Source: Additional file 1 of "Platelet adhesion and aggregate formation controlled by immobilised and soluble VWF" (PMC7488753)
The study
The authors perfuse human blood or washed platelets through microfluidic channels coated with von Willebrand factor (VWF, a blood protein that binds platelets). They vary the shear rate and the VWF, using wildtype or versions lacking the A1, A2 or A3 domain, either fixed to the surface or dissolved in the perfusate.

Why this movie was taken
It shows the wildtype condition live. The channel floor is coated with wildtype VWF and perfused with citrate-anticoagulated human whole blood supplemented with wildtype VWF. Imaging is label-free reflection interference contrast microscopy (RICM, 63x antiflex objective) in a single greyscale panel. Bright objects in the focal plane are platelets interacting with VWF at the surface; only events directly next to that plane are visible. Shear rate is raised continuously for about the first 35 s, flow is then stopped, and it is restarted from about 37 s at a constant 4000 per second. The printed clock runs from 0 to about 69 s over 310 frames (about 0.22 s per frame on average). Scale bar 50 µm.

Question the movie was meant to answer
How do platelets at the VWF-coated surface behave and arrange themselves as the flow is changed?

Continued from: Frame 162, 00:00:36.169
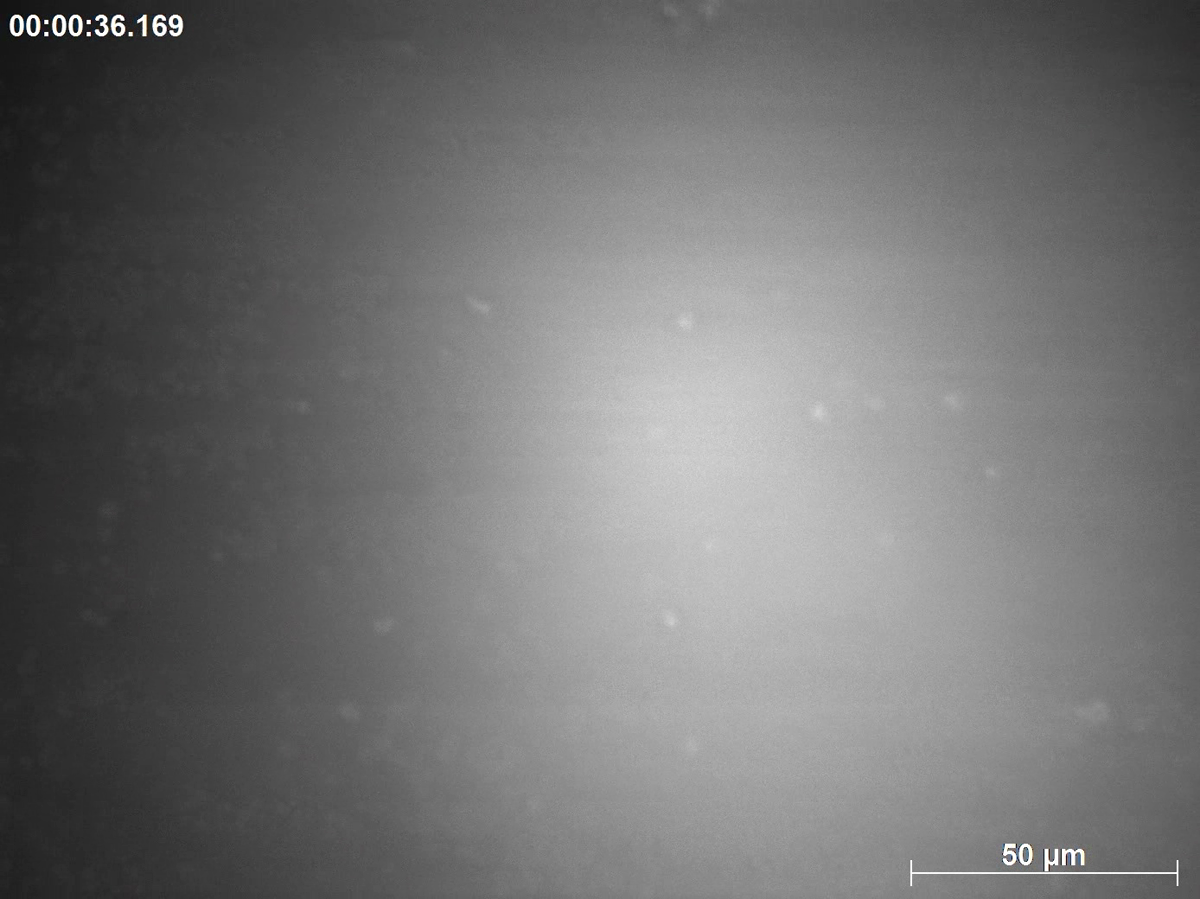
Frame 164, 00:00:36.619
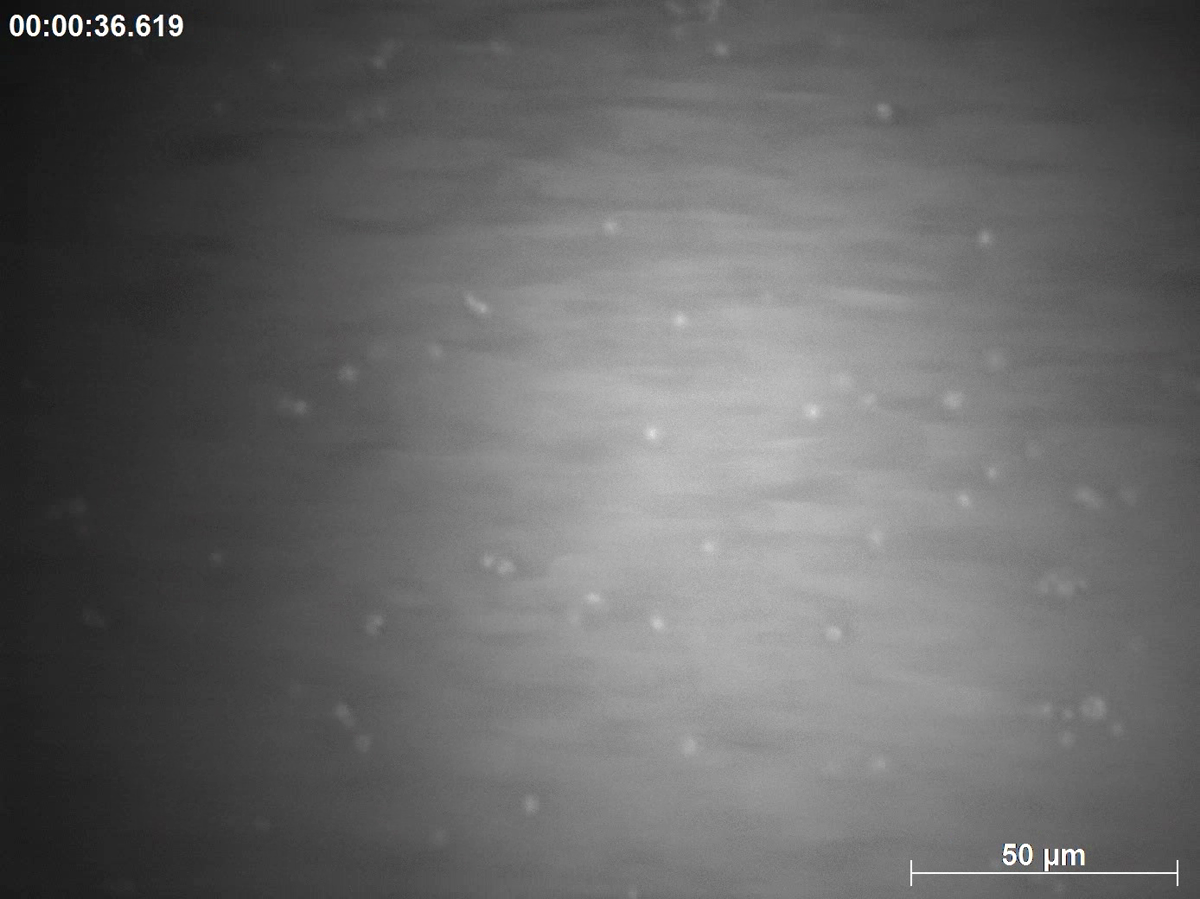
Real release now looks much likelier than defocus. The scattered platelets sharpen again, but the rows and the dense band do not return. Roughly 30–40 single cells or small groups now mark the floor, up from about twenty. Some of these were faintly present before, so refocusing explains part of the gain; others may be settling or newly caught. Few sit where platelets stood before the collapse, so many are probably fresh arrivals, or released cells that re-attached elsewhere.

Blood is still moving. The smooth background breaks into streaks along the flow axis, probably red cells now slow enough to leave individual motion trails. Flow was therefore faster until just before, and could have carried the freed platelets away.

The platelets on the floor stay put as blood passes, so they are held. Most isolated cells move by less than about 1 µm, and the clearest larger shift is about 2.5 µm downstream; no upstream recoil is evident. This gives no sign of stretched tethers springing back as drag falls, though a recoil completed within the collapse itself would be missed. Neither tethers nor A1–GPIbα bonds are visible.

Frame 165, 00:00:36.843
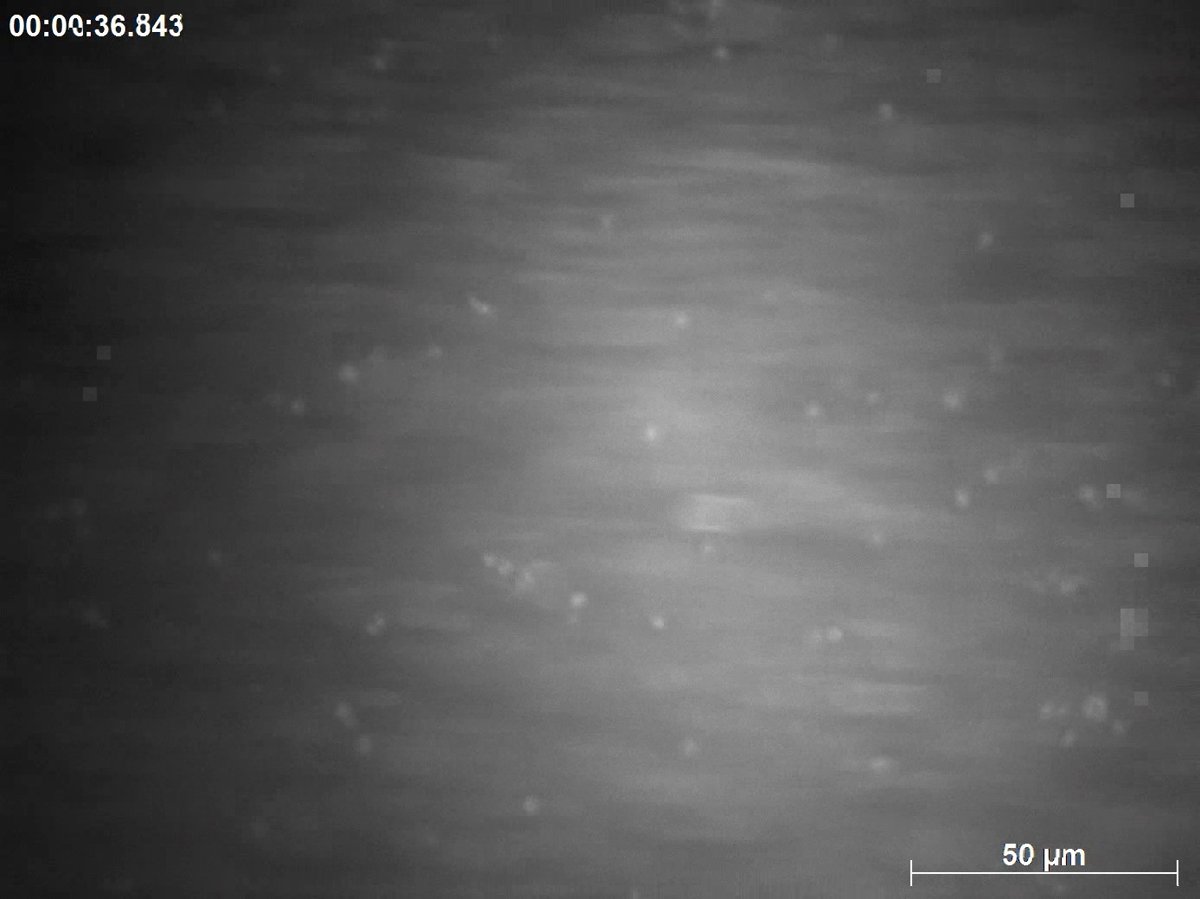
The platelets on the floor mostly stay attached while the blood slows around them, so this interval shows retention rather than a second wave of release. Most single cells and small groups keep their places to within half a micrometre, and the lost rows still do not return, which continues to favour real release.

A probable red cell now passes close enough to the floor to show its outline, about 8 µm wide but smeared to roughly 14 µm along the flow axis. That smear implies a speed of at least about 30 µm/s, far below what 4000 per second would give, so this is probably residual flow before the restart.

Small movements continue. Bright points and a curved edge appear beside one stationary pair; they probably belong to another red cell drifting past rather than to newly bound platelets. One platelet slides about 3 µm downstream toward a stationary cell. A tether or short-lived A1–GPIbα contacts could allow this. A few platelets fade, but general dimming makes their release uncertain.

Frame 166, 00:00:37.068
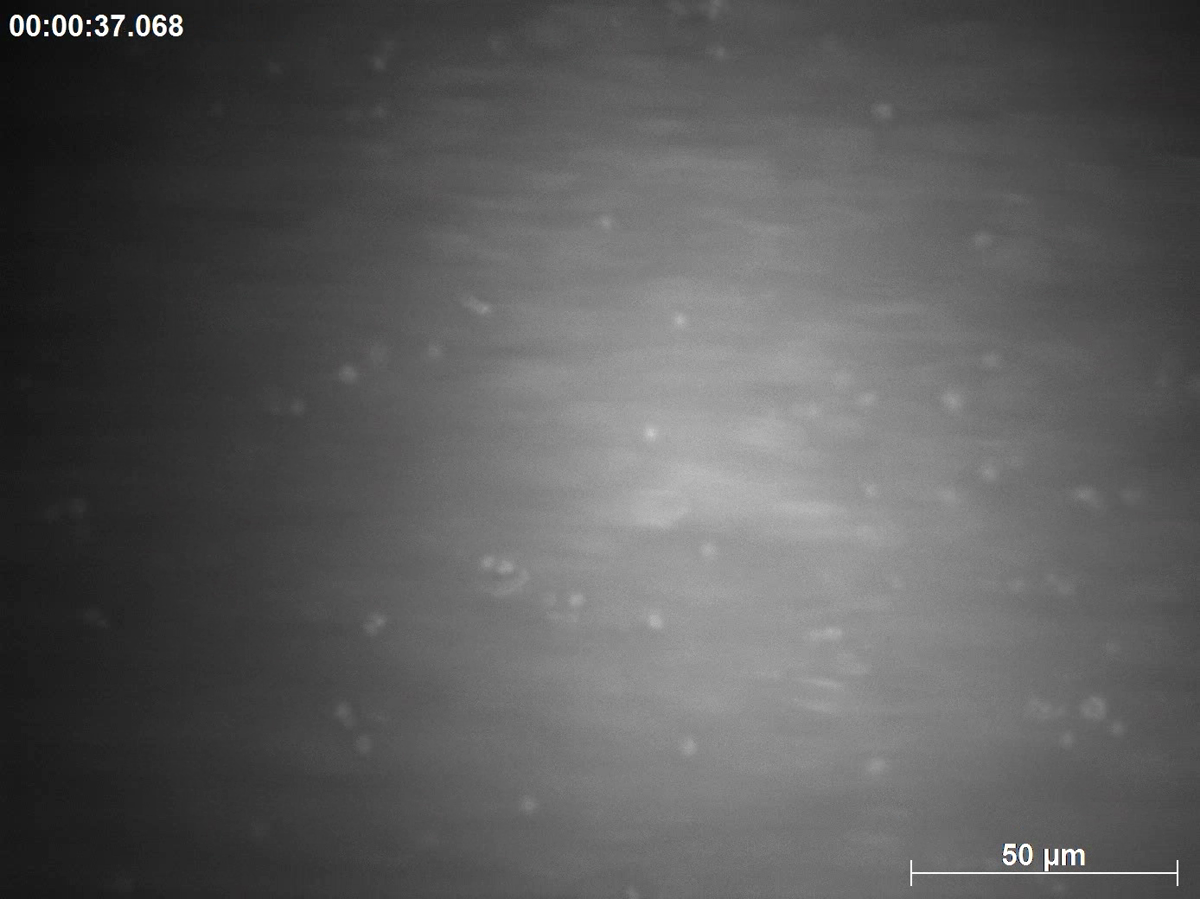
The platelets left on the floor after the collapse still hold to the VWF coat, with a few loose enough to be nudged along by slow blood. Most isolated cells and pairs keep their places to within about half a micrometre. A few shift about 1 µm, at most about 2.5 µm, and those that can be followed clearly move downstream. Such uneven movement argues against stage drift and fits slack tethers or a few exchanging A1–GPIbα bonds.

The planned restart is not evident yet. Probable red cells near the floor still show partial outlines, one roughly 10–13 µm long. If it is the cell seen before, it moved about 10 µm downstream, near 50 µm/s, in line with the speed its smear implied. Blood is therefore still creeping forward rather than backward. At 4000 per second, even a cell centred 2 µm above the floor should travel several millimetres per second.

A curved outline beside one small platelet group is probably a passing red cell's edge. One or two platelets may have settled nearby, but no rows are re-forming, which further favours release over defocus.

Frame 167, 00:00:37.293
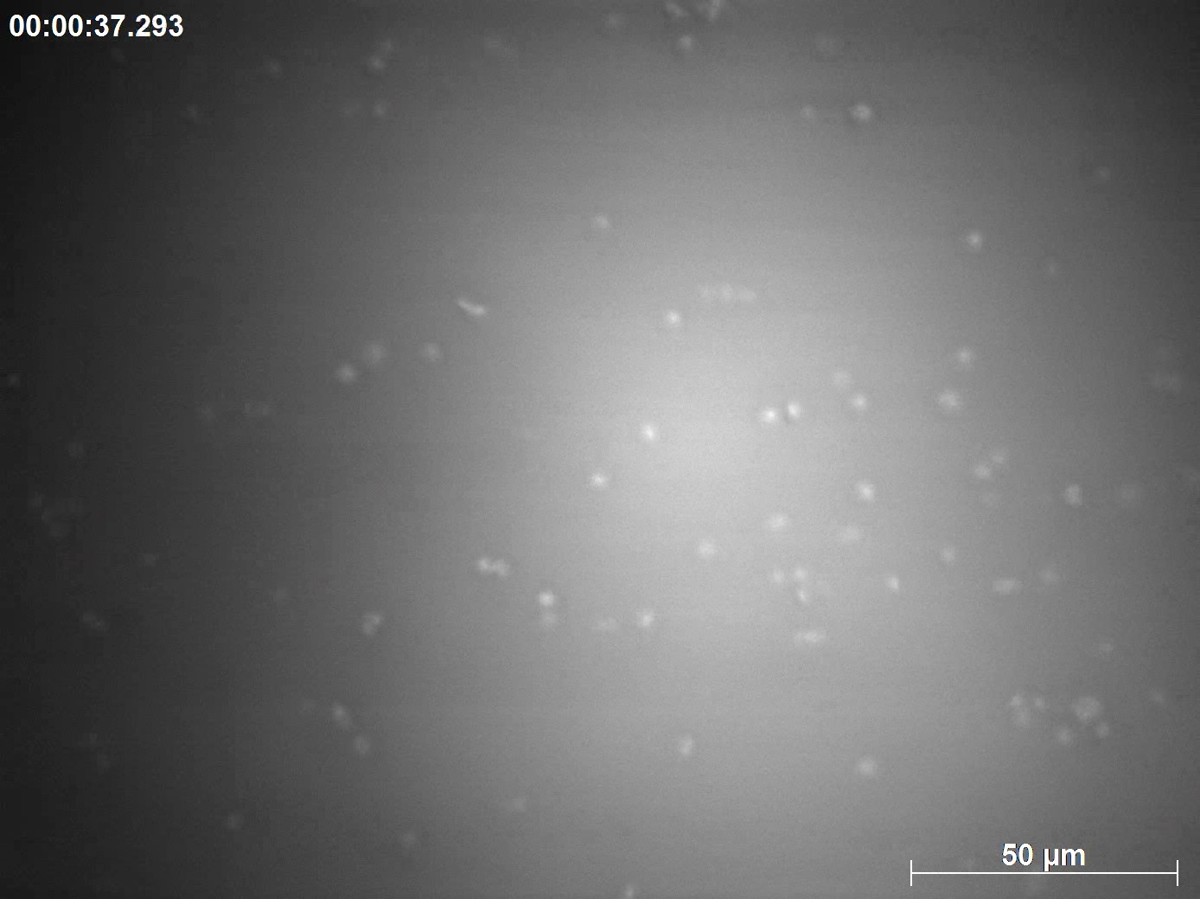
Flow has probably restarted, and platelets are already being caught again. The streaks and outlines of slow red cells vanish, leaving an even background, as expected once red cells move fast enough to blur together. The red-cell edge beside one small group has gone, but its platelets remain.

Most platelets already on the floor keep their anchorage through this change. Nearly all that move clearly shift downstream, commonly 0.5–1.5 µm and in one case about 5–6 µm, while some barely move. Returning drag could be tightening slack tethers or making some cells slide on exchanging A1–GPIbα bonds.

Perhaps a dozen or more extra platelets now mark the floor, including bright single cells where none were evident. Clearer contrast may unmask some, but several probably represent capture as shear re-exposes VWF A1 sites. An 11 µm, three-lobed streak could be a short row or a platelet moving during exposure. The old rows do not reappear, which again supports release over defocus.

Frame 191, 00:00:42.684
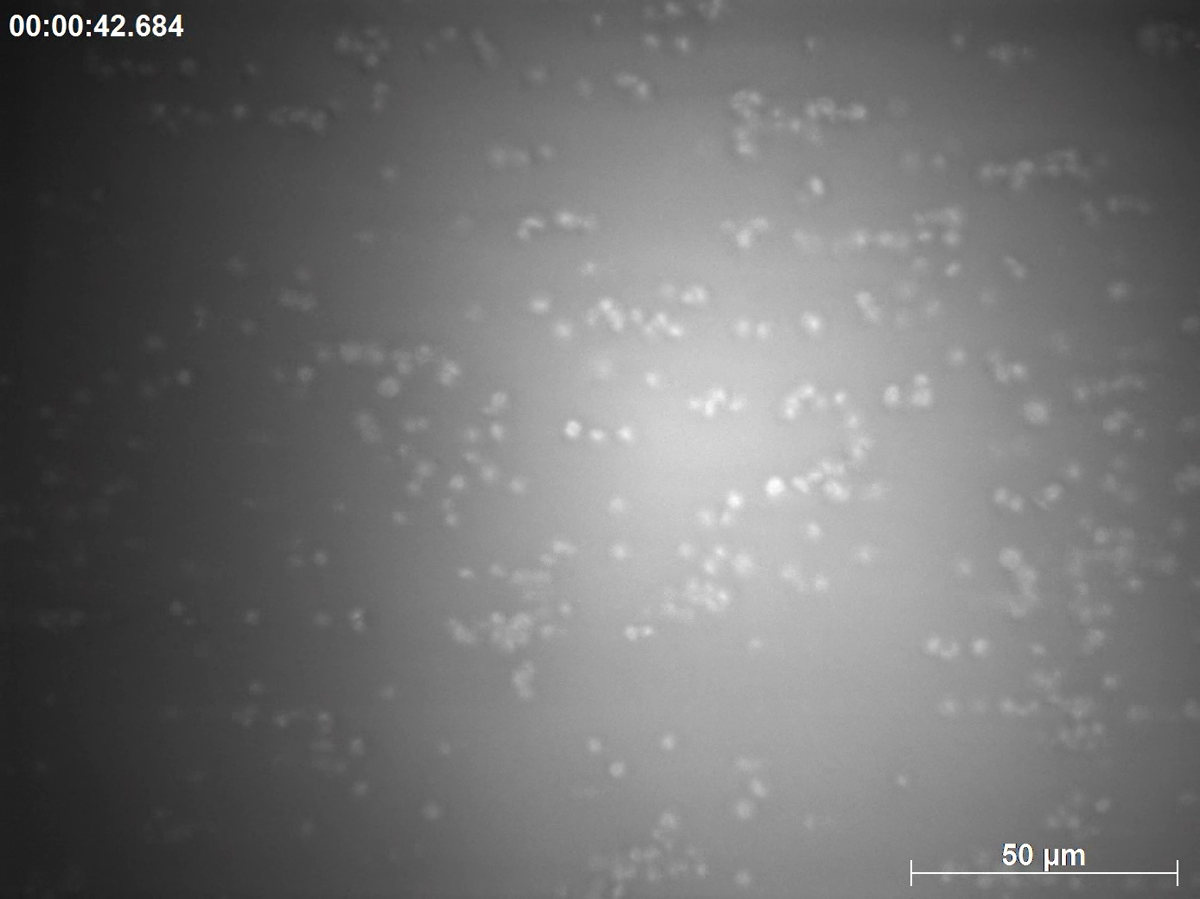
Platelet capture has resumed strongly and exceeds release: in 5.4 s the VWF floor goes from about 60 platelets to well over 200, steadily and with no clear plateau. The collapse therefore left both coat and platelets competent to bind. Restored shear has probably re-stretched VWF, exposing A1 sites that catch GPIbα quickly enough to stop cells at 4000 per second. The new rows do not retrace the dense earlier array, further favouring release over defocus and suggesting that fixed sticky lanes in the coat do not set where rows form.

Binding is still reversible. A row of about eight platelets gathers within a second, then slides and largely disperses in the next. A looser group creeps downstream at roughly 6–8 µm/s, changing shape and membership. Yet one platelet already present at the restart slides about 4 µm, slowing as it goes, and settles in a three-cell row that lasts to the end of this interval, perhaps as its tether tightens or bonds accumulate.

During the last second a hooked chain assembles partly across the flow, suggesting platelet–platelet links, probably through dissolved VWF, as well as capture on the coat. No spreading is evident.

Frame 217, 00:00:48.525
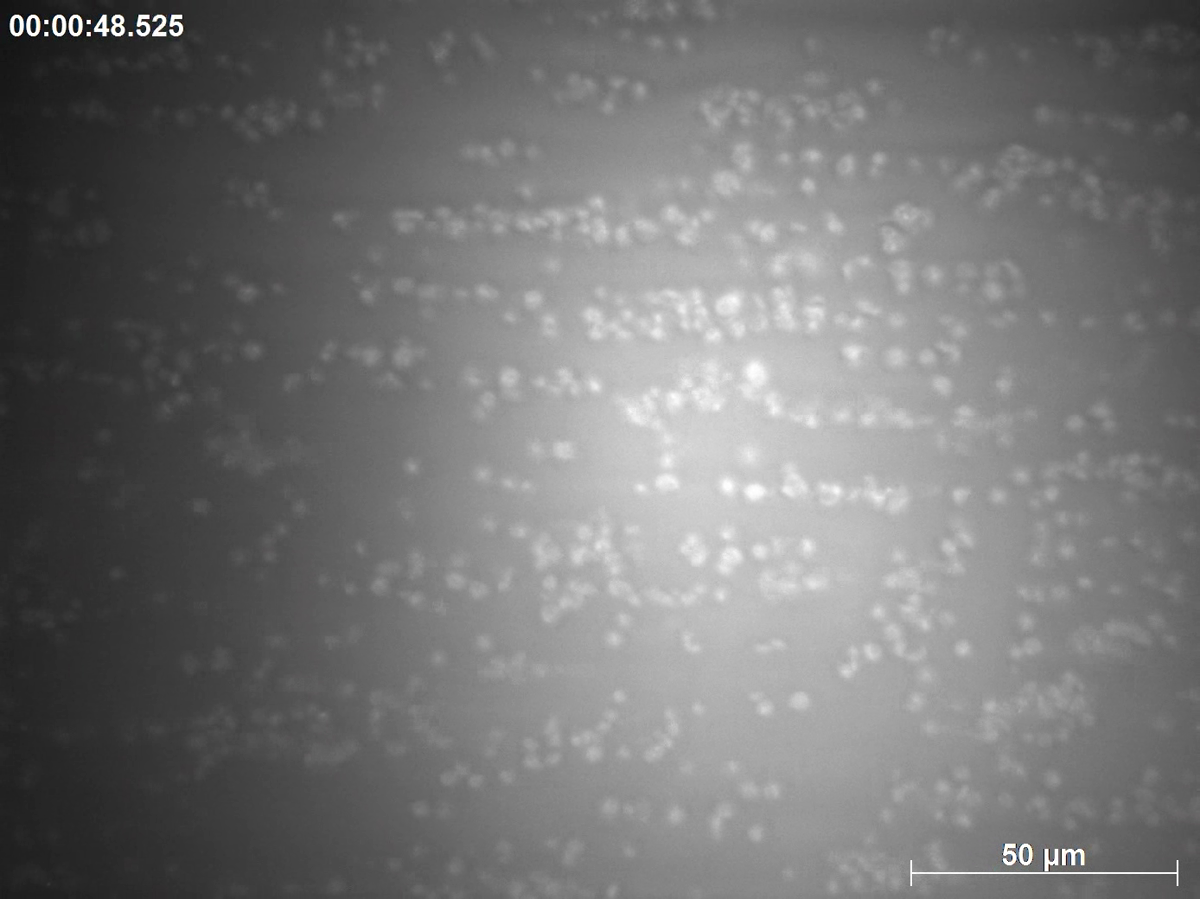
Platelet capture still exceeds release at constant shear: cell numbers on the VWF coat roughly double in 5.8 s, and scattered groups become flow-aligned rows again. One row now runs about 60 µm. Gaps in another fill to form a band about 45 µm long and two to three cells wide, so bound platelets probably recruit others through dissolved VWF, as the ramp suggested. A rising ramp is therefore not needed to build these rows.

Adhesion remains mobile. One short row slides about 10 µm downstream, slowing from roughly 3 to 1 µm/s, as expected if A1–GPIbα bonds or tethers accumulate. The three-cell row that had held until now slides and pulls apart by 45.6 s. One bright platelet at the hooked chain's lower end creeps only about 4 µm, while the rest of the chain folds, swings downstream and contributes to a cross-flow link between rows. Such uneven drag and repeated regrouping suggest exchangeable platelet–platelet bridges. There is still no clear spreading.

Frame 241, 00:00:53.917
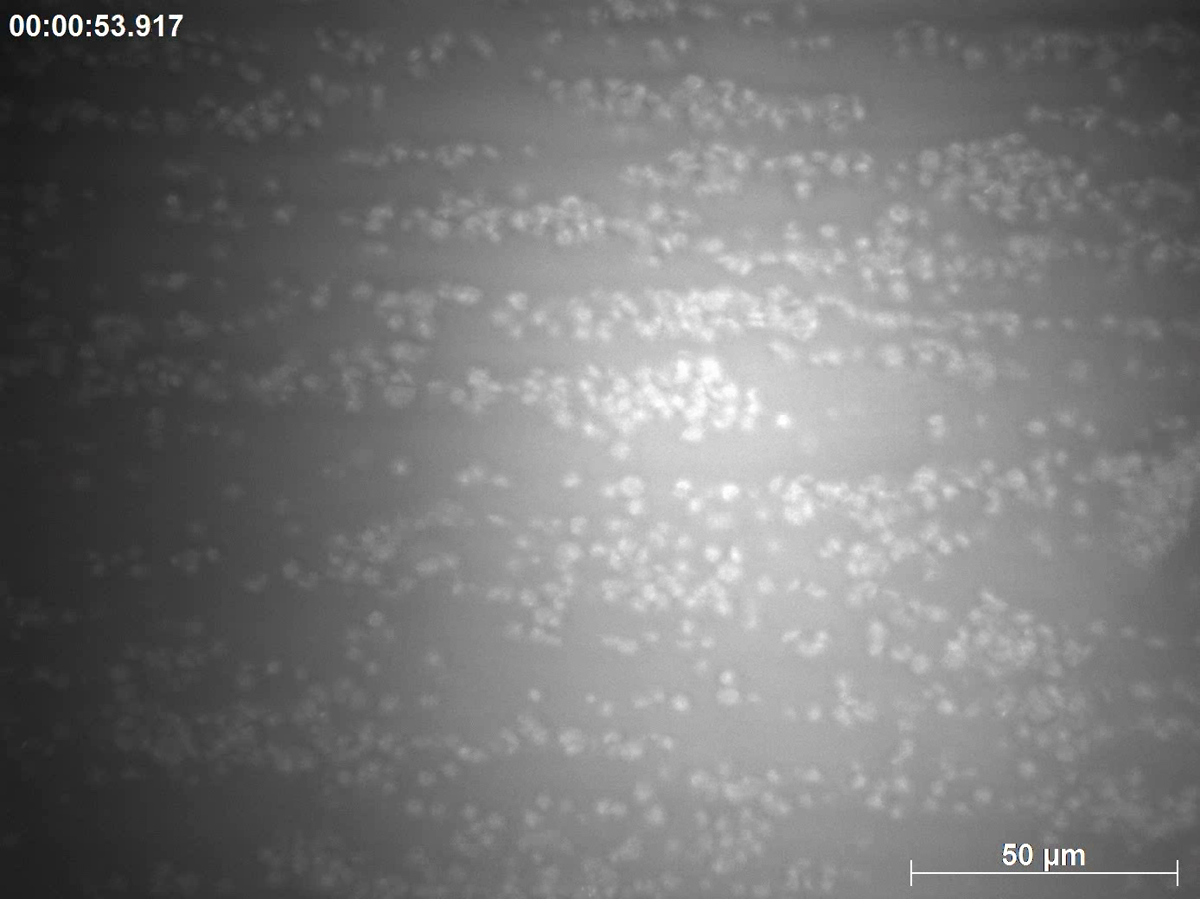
The platelets are now consolidating as much as accumulating: numbers still rise, but more modestly than before, while rows merge into bands and dense patches at constant shear. Much of the patch growth comes from cells already bound. A row reaching about 30 µm upstream of the central cluster buckles, slides downstream and folds into it within about 3 s, leaving the floor behind it nearly bare. Its upstream VWF anchors probably failed while links between platelets held.

The same happens with a curved chain slanting across the flow at 52.1 s: it collapses into a loose group and merges toward the neighbouring row by 53.9 s. The cross-flow link I noted earlier parts by about 50 s, so such bridges are transient. The bright platelet at its lower end creeps about 7 µm downstream, near 1 µm/s.

Clusters probably act as brakes, catching drifting platelets through many shared A1–GPIbα bonds. Individual cells remain distinct and unspread, so firm integrin adhesion is still not evident.

